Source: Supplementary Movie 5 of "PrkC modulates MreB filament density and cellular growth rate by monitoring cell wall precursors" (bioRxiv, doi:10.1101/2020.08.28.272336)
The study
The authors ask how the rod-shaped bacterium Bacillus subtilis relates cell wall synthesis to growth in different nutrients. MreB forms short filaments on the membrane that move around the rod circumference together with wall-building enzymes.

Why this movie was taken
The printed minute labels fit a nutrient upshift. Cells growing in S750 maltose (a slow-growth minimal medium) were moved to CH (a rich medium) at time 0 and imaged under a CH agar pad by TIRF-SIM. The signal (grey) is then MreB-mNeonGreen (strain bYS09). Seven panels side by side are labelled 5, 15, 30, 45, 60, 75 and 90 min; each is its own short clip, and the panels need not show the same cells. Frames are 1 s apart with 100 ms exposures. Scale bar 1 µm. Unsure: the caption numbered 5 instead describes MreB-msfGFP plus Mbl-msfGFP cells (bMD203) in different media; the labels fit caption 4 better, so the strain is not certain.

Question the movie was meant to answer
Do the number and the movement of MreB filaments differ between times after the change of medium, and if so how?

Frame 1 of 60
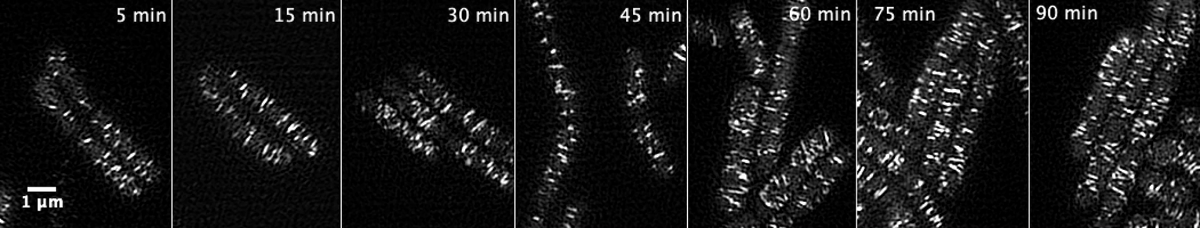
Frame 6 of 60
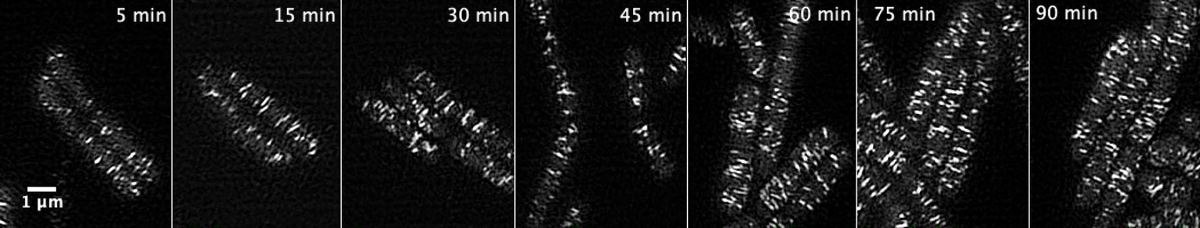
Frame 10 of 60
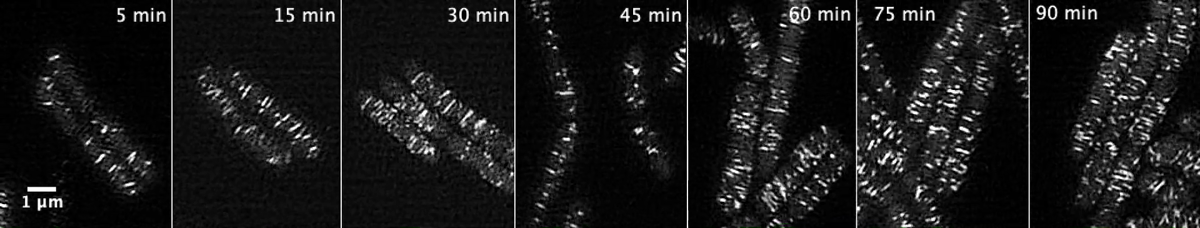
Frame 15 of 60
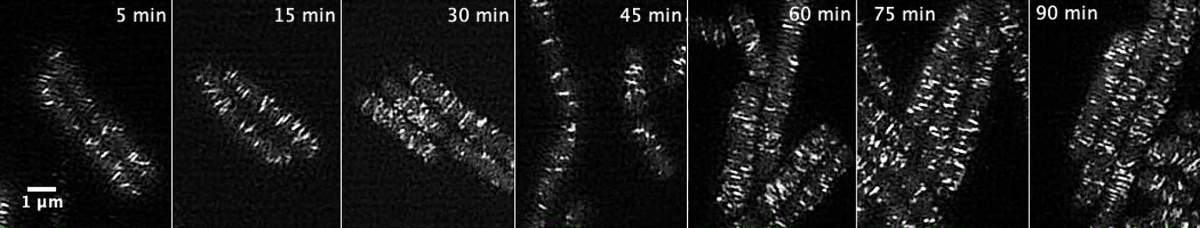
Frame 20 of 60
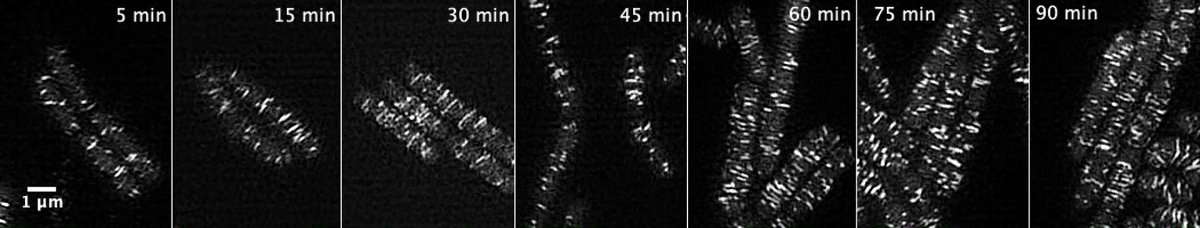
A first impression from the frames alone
The shift may mobilise or turn over existing MreB filaments more than it adds new ones. My notes give a two- to threefold rise in steadily moving tracks per area, from about 6 to 12–19. The density of all visible filaments rises only from about 6 to 7–9 per µm², and the nearly still fraction falls from over 40% to 16–23% at 45 to 75 min. 'More complexes' alone does not explain this mismatch. Still filaments could be engaged by synthases after the shift. Alternatively, each filament could stay trackable for less time, so more tracks are counted over 59 s at similar instantaneous density. The 90 min still fraction (33%) does not fit a simple trend. Measurements are from the notes; the mechanism is inference from few cells.

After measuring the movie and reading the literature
Early stillness of MreB filaments after nutrient upshift
In one movie, MreB filaments that help build the bacterial wall are mostly still in the few cells seen 5 and 15 minutes after a move to rich food and move more later, but a second upshift movie shows only a faint version, and the counts cannot tell restarted filaments from newly added moving ones.

MreB filaments circle the rod with the enzymes that build its wall. More moving filaments can mean that filaments were added or that still ones started. The first reader saw moving tracks rise more than total density after a nutrient upshift and proposed mobilisation or faster turnover.

What speaks against comes first. No filament or cell can be followed across the shift in this file, so mobilisation is untested. Each time point is one field. The second upshift movie, SM4, has a still fraction of 0.29 at 15 min, 0.15-0.24 at 45-90 min and no rise in directed fraction; 0 of 19 of its cell groups is as still as the main movie's 5 and 15 min rods. Steady-state movies SM1 and SM2 give no clean order by growth rate.

Seen in the main movie: the still fraction is at least 0.53 in 4 of 4 rods at 5-15 min and 1 of 2 at 30 min, but in 0 of 7 at 45-75 min and 0 of 3 at 90 min. Directed tracks rise from about 3 to 7-10 per µm2 while detected filaments go from 4.3-4.8 to 4.5-6.3. Pixel autocorrelation and kymographs agree without tracking. Drift, thresholds and blindness to early motion do not explain it. At 90 min the still fraction is back to 0.39.

I ran the missing test by simulation. Proportional doubling of still and moving filaments fails to reproduce the pattern, so the moving share did rise in these cells. But adding only moving filaments reproduces it about as well as restarting still ones: detected density barely rises, directed tracks triple, and still filaments seem to disappear though none was lost. The movie therefore cannot separate the two. Turnover gains no support: track lengths are flat, though capped by the narrow imaged strip.

Why early cells are quiet is also untested. They were spun, resuspended and imaged at once under a pad; Middlemiss et al. warn that departures from careful handling lower speed or the motile share; salt stress makes MreB more static. No mock shift is shown.

The paper plots directed density and velocity only, and reports a diffusive-to-directional change for MreC across media. The nearest paper, Billaudeau et al., separated these variables in a B. subtilis upshift and found constant density and, across media, a constant directed fraction; the fraction rose in E. coli. What remains new is an unreplicated early stillness in four rods. A same-cell shift with a mock-shift control would decide.

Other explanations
Mobilisation of existing still filaments as the main cause (about 20%). For: still density falls from 2.5 to 1.3-1.8 per µm2 at 45-75 min. Against: it is 2.55 at 90 min with moving density unchanged; crowding alone makes still density seem to fall; SM4 shows no rise in directed fraction. Required test, not possible here: following the same cells or filaments through the shift.
Addition of moving filaments with the still pool constant (about 40%; compatible with the early-state account above). For: simulation fits; 90 min fits; paper's model is more filaments. Against: 45 min, where detected density does not rise (4.5 against 4.3-4.8).
Faster turnover or shorter trackability (about 5%). Track lengths are flat, but capped by the narrow TIRF strip, so lifetime is untested.
Lower speed in early cells, crossing the cut-off: simulated 15-22 nm/s lowers directed fraction to 0.38-0.39 from 0.53 and raises still to 0.41-0.53. Partial rival; directed speeds overlap (24-32 early, 24-37 late).
Handling or osmotic stress: untested, as no mock shift is shown.
Optical artefact (5-10%): early panels have lower contrast, but still and moving spots are equally bright; drift is at most 70 nm.

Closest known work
PMC5467245 (Billaudeau 2017, opened), nearest: B. subtilis S-to-LB upshift with total density, speed and directed fraction measured separately. Total density constant, speed up after about 15 min; directed fraction constant (about one third) across B. subtilis media, rising up to about twofold in E. coli upshift. Same question and variables; different media, fusion, perfusion and diffraction-limited imaging. It speaks against a general rise of moving fraction in B. subtilis.
PMC11208587 (Middlemiss 2024, opened): MreB motile 81% of the time with pauses; RodA level sets pausing; growth rate has only modest effect on processivity and switching; handling affects the motile share. No upshift.
PMC7468405 (Dersch 2020, opened in part): salt stress gives fewer, more static MreB filaments.
Left as new: only an early low moving share after maltose-to-CH shift in TIRF-SIM, in 4 of 4 rods at 5-15 min of one movie, unreplicated.

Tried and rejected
Withdrawn from my first version: that the mismatch is largely a counting effect. In a check crowding reduced directed tracks and detected density about equally at fixed moving fraction, and proportional doubling fails in a check. Also withdrawn: that still filaments pay for at most 40% of the gain at 60-75 min and that this favours addition; apparent still density is biased by crowding.
Threshold choice, drift, linking noise and early blindness to motion: do not explain the trend.
Results against a simple growth-rate rule: SM1 directed fraction LB 0.54, CH 0.35, glucose 0.56, glycerol 0.58, maltose 0.40; still 0.22, 0.23, 0.25, 0.21, 0.39. SM2 single molecules: directed 0.50 LB, 0.33 CH, 0.41 and 0.32 glycerol, 0.23 maltose; still 0.27, 0.56, 0.18, 0.38, 0.48 (22-93 tracks). SM4 directed fraction falls after 45 min.
The first 90 min kymograph line lay off the cell; redrawn. A journal version of the preprint was not found.

